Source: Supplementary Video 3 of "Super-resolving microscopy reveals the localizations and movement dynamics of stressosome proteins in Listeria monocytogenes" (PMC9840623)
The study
The authors use single-molecule localization and tracking in live Listeria monocytogenes to study where stressosome proteins are and how they move. The stressosome is a large stress-sensing complex; RsbL is a blue-light receptor related to its component RsbR1.

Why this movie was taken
It follows RsbL, tagged at its N-terminus with the photoconvertible fluorescent protein mEos3.2, during long imaging with 405 nm (photoconversion) and 561 nm (excitation) lasers, which also irradiate the cells. The strain is probably wild-type EGD-e producing the fusion from a plasmid, as in the matching figure; the video caption does not say. Live cells lie on coated glass under an agarose pad at about 21 °C. Each image is not a raw picture but a reconstruction of the molecules localized over 5000 camera frames; brighter colours presumably mean more localizations. One field with many cells; the printed clock runs from 1.4 to 55.5 min, about 1.4 min per image. Scale bar 3000 nm.

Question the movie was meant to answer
How is RsbL distributed within the cells during laser irradiation, and does this change with time?

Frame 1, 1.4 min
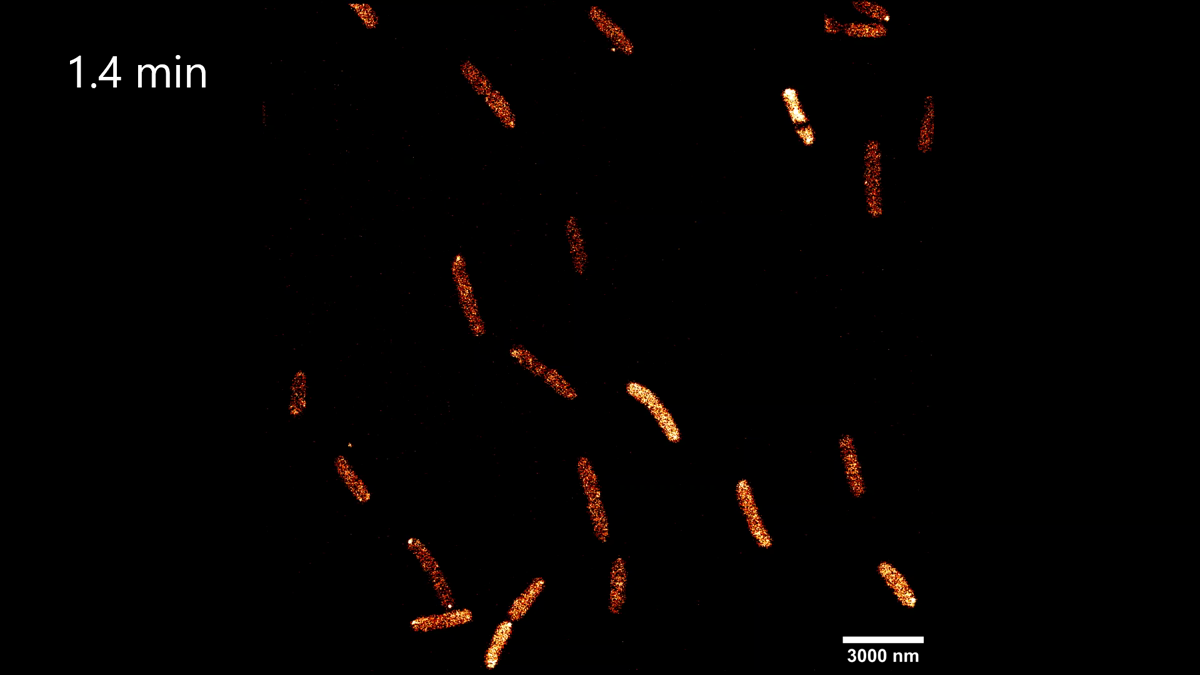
Each Listeria rod carries stressosomes, megadalton assemblies built, from other work, of RsbR1 and its paralogues with the scaffold RsbS, which hold the kinase RsbT. Stress releases RsbT, which starts the cascade that frees the sigma factor SigB to switch on general stress genes. RsbL feeds light into this pathway through a flavin-binding LOV domain that absorbs blue light. The 405 nm laser that converts mEos3.2 probably also excites this flavin and, with 561 nm, may cause oxidative damage, so imaging is itself a possible stimulus. The experiment asks whether RsbL redistributes under it.

At the start, RsbL occupies most of the cytoplasm, with localizations filling the rods from pole to pole rather than outlining the membrane. Since each image pools about 1.4 minutes, this fits freely diffusing RsbL, many scattered complexes, or both. A few cells already have a compact bright spot at a pole, perhaps a cluster or an immobile aggregate. Cells differ strongly in localization density, as expected if plasmid-borne expression varies, though uneven photoconversion could contribute. Several rods are narrowed or interrupted near the middle, consistent with division septa excluding RsbL; these cells were probably dividing when mounted.

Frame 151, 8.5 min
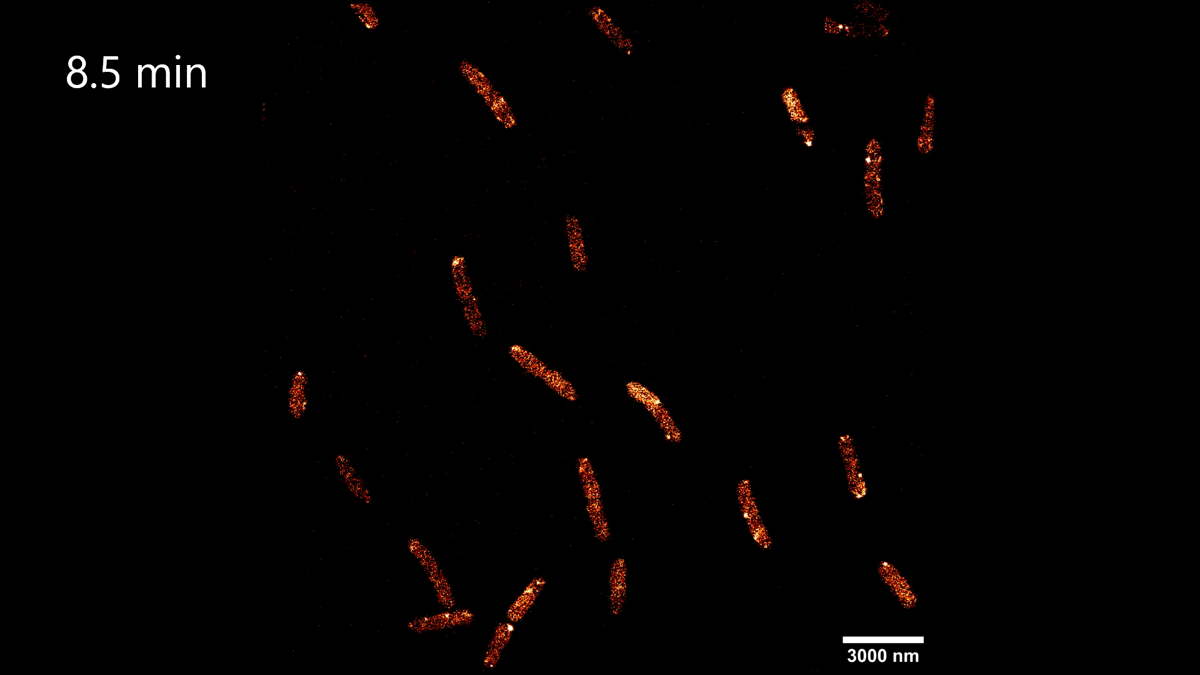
RsbL stays mostly spread through the cytoplasm, still filling nearly every rod from pole to pole, so seven minutes of irradiation has not driven a wholesale relocation. On top of this, small dense spots have become somewhat more common, at poles, along the cell sides and where two sister cells meet. Most are brief: spots appear in one reconstruction and are gone in the next. They could be RsbL-containing complexes that slow or pause for a time, but one mEos3.2 molecule held in place would also leave such a spot, since mEos3.2 blinks in cycles of several seconds (PMC7536177) and each image pools about 1.4 minutes. A few sites last longer. In the rod that starts with spots at both poles, one polar spot is still there at 5.7 min and the opposite one disappears and returns once at 7.1 min, yet both are gone by 8.5 min. That favours slow complexes that linger for minutes over permanent aggregates, although bleaching could also hide them.

The most densely labelled cells lose localizations, while others merely fluctuate. Depletion of convertible mEos3.2 is the simplest explanation, rather than RsbL degradation. The rods show no clear growth or separation.

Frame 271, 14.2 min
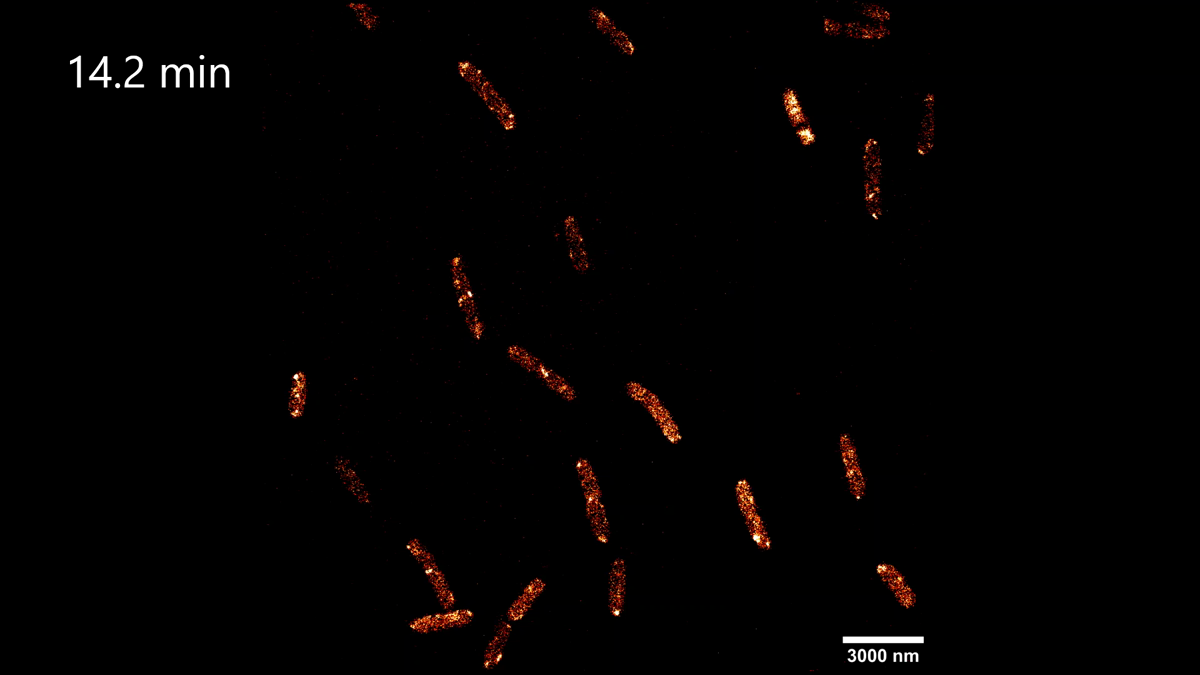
RsbL is now visiting particular sites repeatedly, while most of it still fills the cytoplasm from pole to pole. In the straight rod at the centre, a dense midcell spot present at 10 min weakens at 11.4 min and is back near the same place at 12.8 and 14.2 min. The rod below it shows a spot at one pole in successive reconstructions, and the neighbouring curved cell has a midcell spot at 10 min, then enrichment at one pole. This refines the earlier note: many spots are brief, but some sites recur, which one blinking molecule explains less well.

Poles and midcell are often free of nucleoid DNA, so megadalton stressosomes or damaged-protein aggregates probably linger there; membrane anchoring is another possibility. A light-driven response is not shown, since there is no unirradiated control.

Several rods thin out between spots, making spots stand out, yet others stay dense, so depletion is uneven. Growth remains undetectable.

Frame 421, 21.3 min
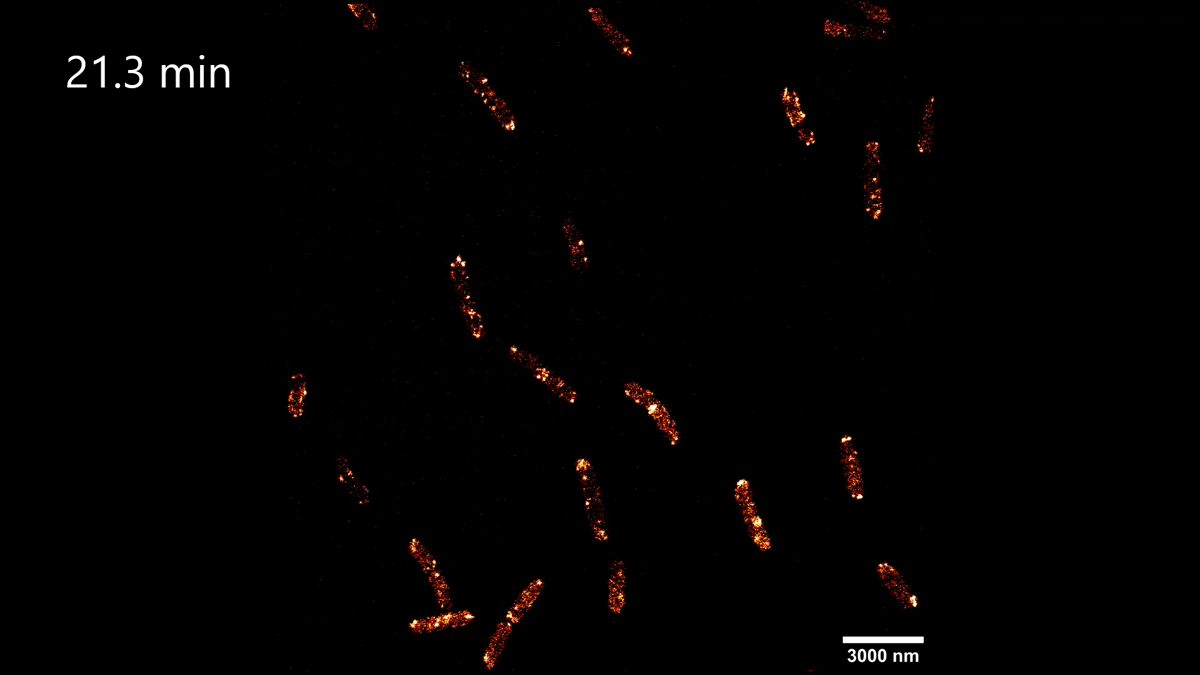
RsbL is shifting from a cytoplasm-filling pattern toward discrete spots, and the cell interior is losing its share. In twelve of the less densely labelled rods, dense spots rise from about ten per image in the first 8.5 min to over thirty by 18.5 to 21.3 min, while total signal in those rods falls. The long rod below the straight central cell keeps a cluster at one pole while its interior thins, and the central cell's midcell site stays occupied. The curved neighbour remains densely filled until 18.5 min, then gains a midcell spot that strengthens by 21.3 min.

Fading of the mobile pool alone would unmask spots but not multiply them in rods too dim to have hidden them, so more RsbL is probably being held in slow complexes or aggregates, perhaps through light- or damage-induced assembly. Repeated blinking of immobile molecules remains possible.

The change in position is shared. At first RsbL was densest along the axis of every rod; now the edge is about as dense as the axis, and poles and midcell are beginning to exceed the stretches between them. The short isolated rod shows this most clearly, with an emptier centre and peripheral spots at 19.9 and 21.3 min. Nucleoid exclusion of slow complexes or membrane association could explain it. In cell fractions, RsbL came down with RsbR1 from the membrane rather than the cytosol (PMC7705745).

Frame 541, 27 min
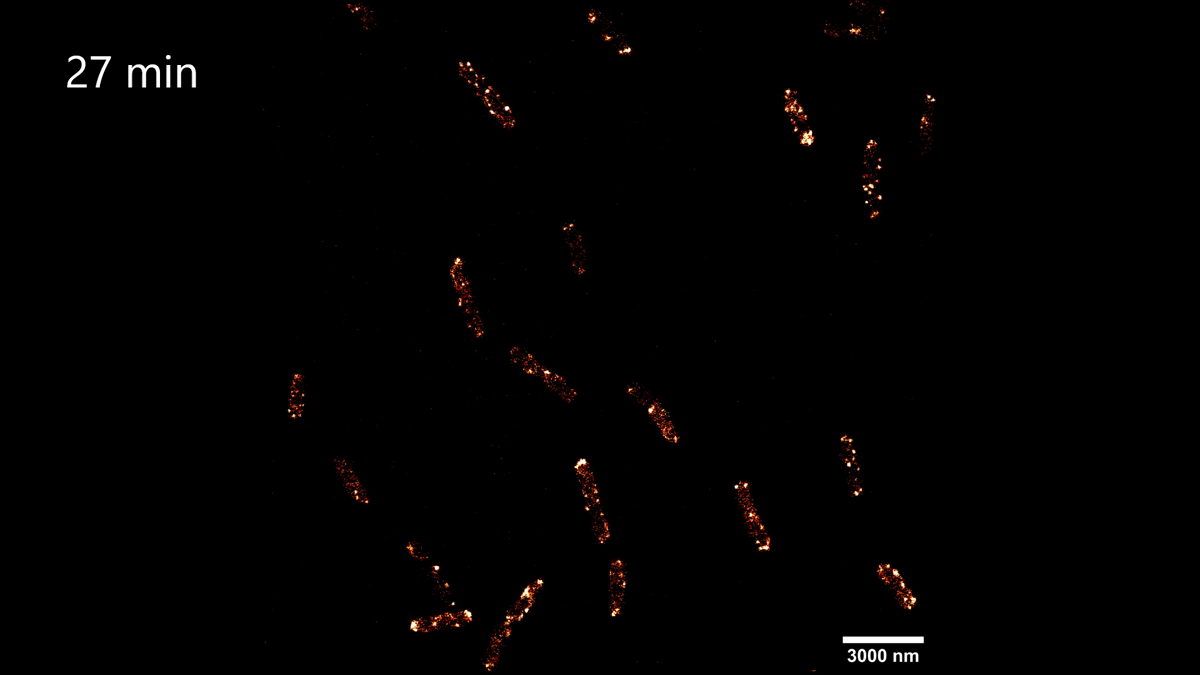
RsbL keeps exchanging between a dispersed cytoplasmic pool and a few favoured sites, but those sites now fall in similar places in most rods. Poles and midcell hold more RsbL than the stretches between them, and the cell edge more than the axis, as expected if slow complexes are kept out of the nucleoid, with membrane attachment as an alternative.

Individual sites still turn over. In the curved cell, the strong midcell spot of 21.3 min is gone at 22.8 min, a band of enrichment crosses midcell at 24.2 min, and a compact spot stands out again at 27 min, when the cell has thinned, especially in one half. This better fits complexes that linger and then move, disperse or go dark than steady growth of one cluster. The straight central cell keeps midcell spots throughout. The long rod below it has its strongest spots at the opposite pole at 24.2 and 25.6 min, while its usual polar site weakens, and that site is strong again at 27 min. Its interior also refills somewhat, so its thinning was not simple, irreversible bleaching.

The dispersed signal drops sharply between 25.6 and 27 min in most cells. Stray localizations on the empty glass halve in the same step, so changed illumination, focus or detection probably contributes, on top of slower depletion of convertible mEos3.2.

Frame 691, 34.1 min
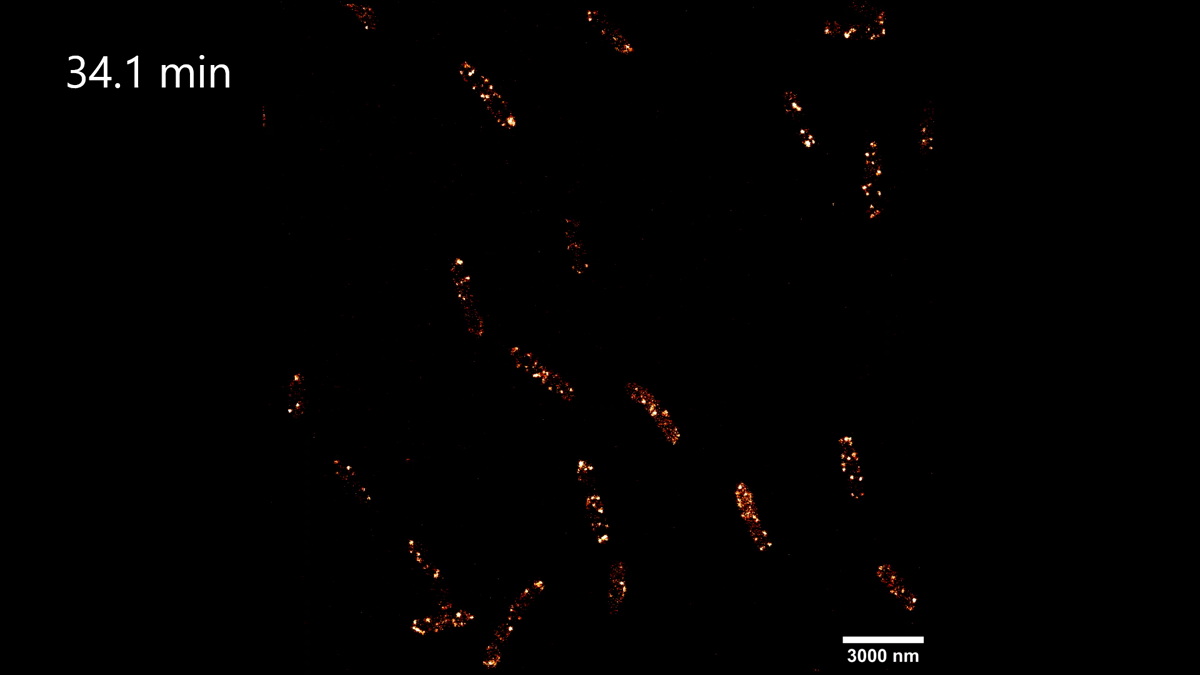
RsbL is now concentrated outside the likely nucleoid regions in most rods: poles hold about one and a half times, and midcell about 1.3 times, the localization density of the stretches between them. Within that pattern, complexes still come and go. The curved cell shows no dominant midcell spot at 28.5 or 29.9 min, a strong one at 31.3 and 32.7 min, then a weaker one at 34.1 min, while remaining well filled. Reappearance after a gap suggests a site holding several RsbL copies that convert in turn, as a multi-subunit stressosome could, or one that complexes revisit.

The long rod below the straight central cell keeps its polar site and repeatedly carries spots at the opposite pole too. The empty stretch beside the first site appears at 31.3 min, fills by 32.7 min and returns at 34.1 min, so it is not a fixed barrier such as a septum. A nucleoid that hinders large complexes but still admits mobile RsbL could leave such a gap, with chance sampling of few molecules adding to the variation.

The short isolated rod and the lower-left rod are reduced to a few spots, mostly toward their ends in the short rod. Depletion of convertible mEos3.2 thins such cells, but across the less dense rods spots remain about three times as numerous as in the first minutes despite the lower signal. Fading alone does not explain that.

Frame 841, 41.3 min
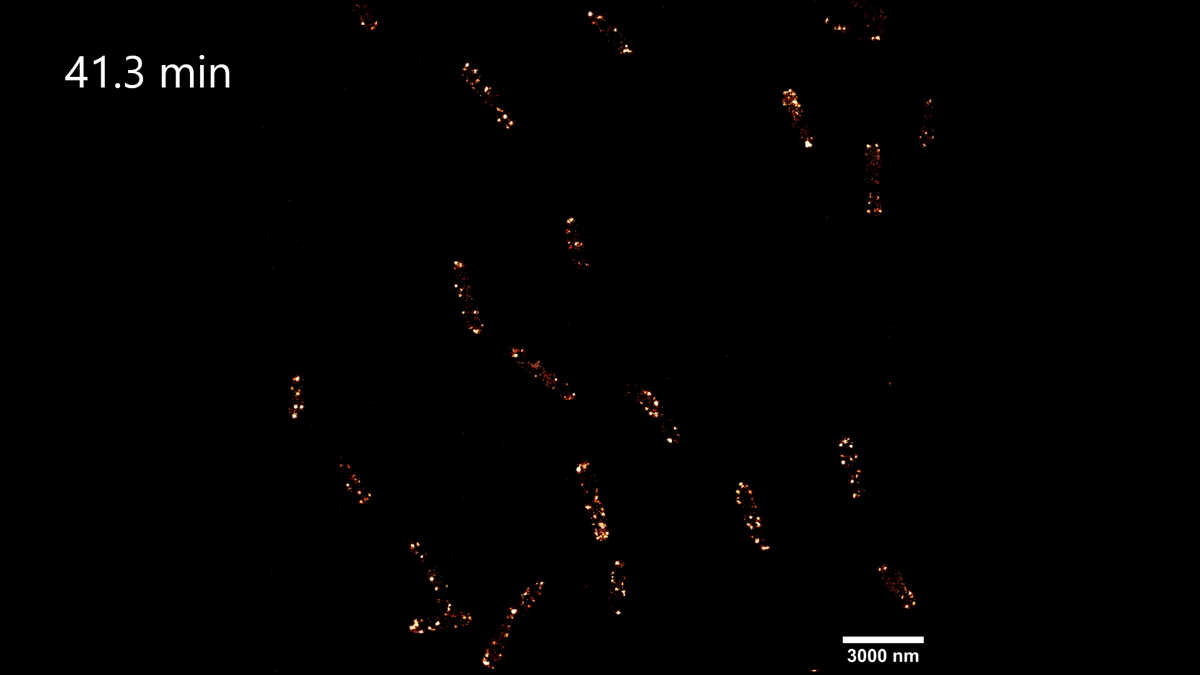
RsbL reaches its most spotted state while its dispersed pool thins even in the cells that held it longest. The dense rod to the lower right of the curved cell is still well filled at 39.8 min, but by 41.3 min it is mostly discrete spots lying along the edges around an emptier interior. Most rods share this edge bias, so chance is a poor explanation for it; complexes near the membrane or excluded by the nucleoid could produce it.

The curved cell, already gappy at 35.6 min, holds spots at midcell in every image from 31.3 to 41.3 min. That is ten minutes of near-continuous occupation, long for one complex and easier to explain by several sharing or replacing one another at a DNA-poor site. The straight central cell still has a small midcell spot at 37 and 38.4 min, only diffuse enrichment at 39.8 min and none by 41.3 min, so its site is recurrent rather than permanently occupied. The long rod's polar site dims at 35.6 min but recovers.

Many cells look fuller at 38.4 and 39.8 min and sparser at 41.3 min. Stray localizations on the empty glass rise and fall with them, so this is mainly a change in illumination, focus or detection. The brief recovery of the short isolated and lower-left rods therefore says little about their reserve of convertible mEos3.2.

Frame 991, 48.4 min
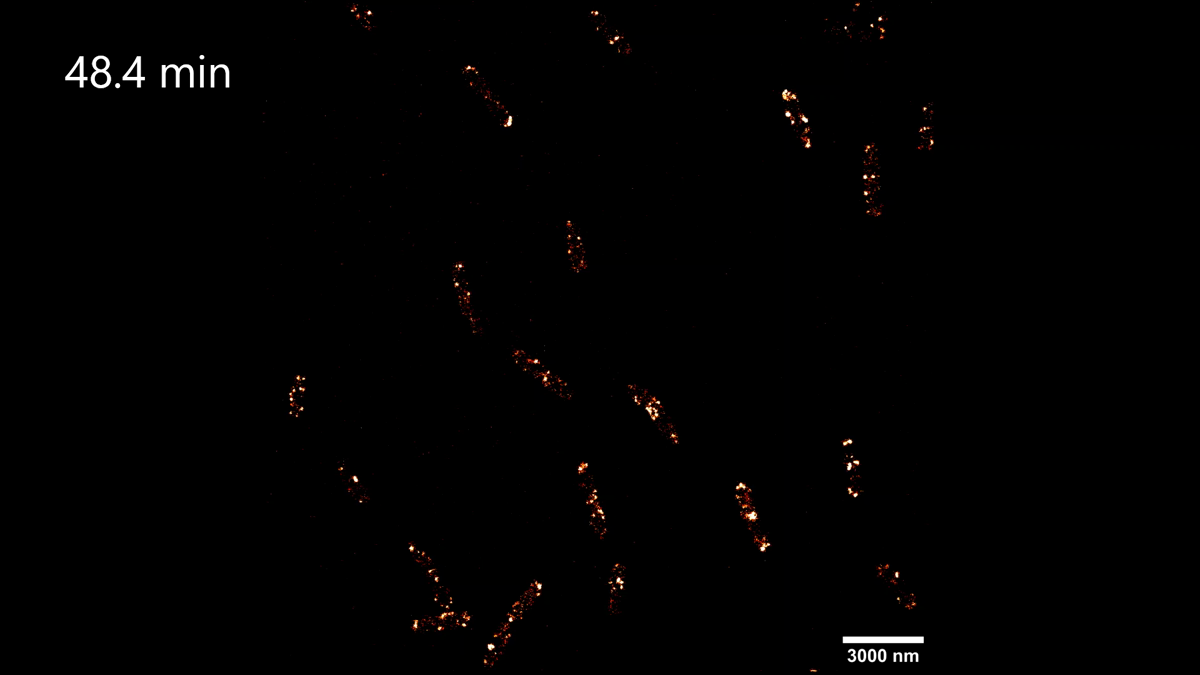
RsbL remains in the same regime: a thin dispersed pool with complexes that occupy poles, midcell and the cell edge for a minute or more and then move, disperse or go dark. The curved cell shows the turnover best. Its enrichment lies toward one pole at 42.7 min, is mostly dispersed at 44.1 min, and is at midcell by 45.5 min. Spots then line the cell and the opposite pole at 46.9 min, before a broad midcell cluster forms by 48.4 min. This cluster is wider than a single spot, so several complexes probably share the DNA-poor midcell, though one image cannot show lasting assembly.

The dense rod to its lower right fills its interior by 45.5 min and has a strong midcell spot at 48.4 min, so its edge-lined look comes and goes. Averaged over these minutes, though, most rods still hold more RsbL near the edge than along the axis, which keeps membrane association and nucleoid exclusion both open. The long rod keeps its polar site, dimmer around 42.7 min and strong again by 46.9 min.

Dense spots are now fewer than at 41.3 min, as the whole signal sinks. Localizations persist after 48 min, so convertible mEos3.2 is not exhausted. New synthesis should add little, since mEos3.2 takes more than 11 hours to mature in E. coli (PMC12267110). Growth is still not evident.

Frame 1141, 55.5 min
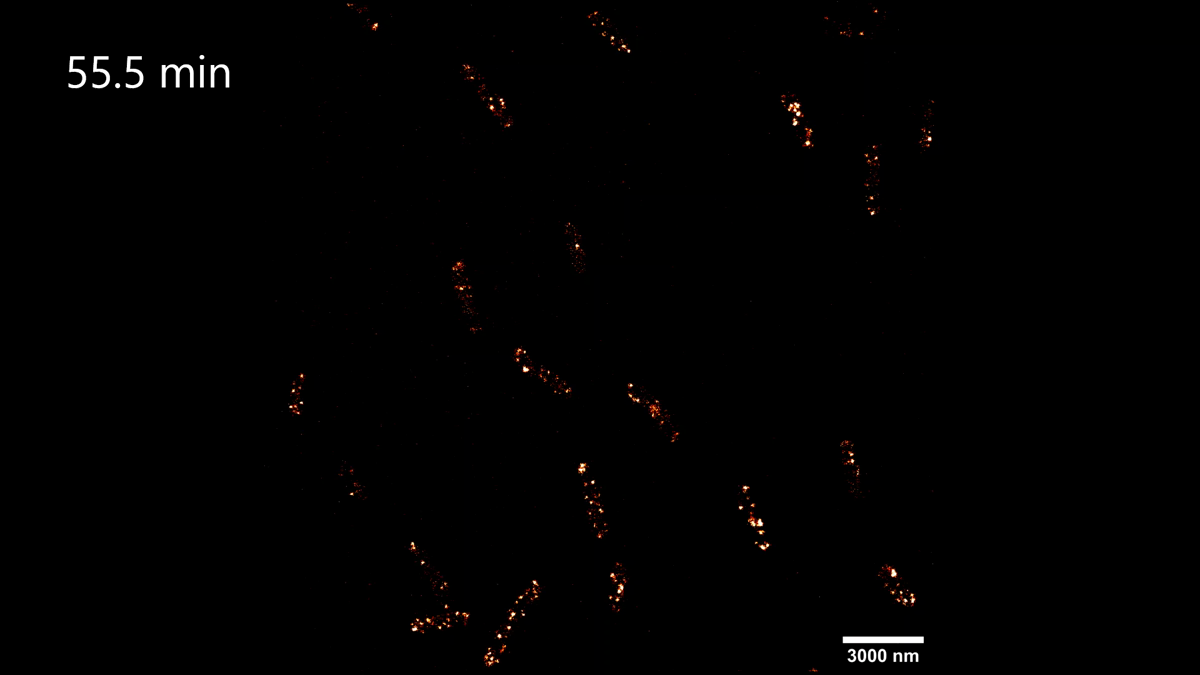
RsbL ends the movie as a thin dispersed pool with short-lived complexes, still biased toward midcell and the cell edge in most rods, while the polar bias has become weak and variable. Dense spots have dropped to about half their number at 41.3 min as the signal fades, so spots as well as the mobile pool are now being lost, probably because convertible mEos3.2 is running down.

The curved cell's broad midcell cluster is broken up by 49.8 min, when its spots lie toward one pole. Midcell spots are back from 51.2 to 54.1 min, strongest at 52.6 min, and only faint enrichment remains there by 55.5 min. The site is reused rather than permanently filled. The straight central cell carries its main spots in one half at 54.1 min and near the opposite pole at 55.5 min; different complexes lighting up could explain this as well as movement.

The long rod's polar site, weaker at 54.1 min, is strong again at 55.5 min and remains the steadiest, probably slow complexes or an aggregate held in DNA-poor cytoplasm.

Over 55 minutes, RsbL goes from filling the rods to a sparse, spotty pattern that leaves the probable nucleoid regions emptier. Loss of convertible mEos3.2 explains the fading, but not the earlier rise in spots or their shared positions. Light- or damage-driven clustering fits both, though there is no unirradiated control.

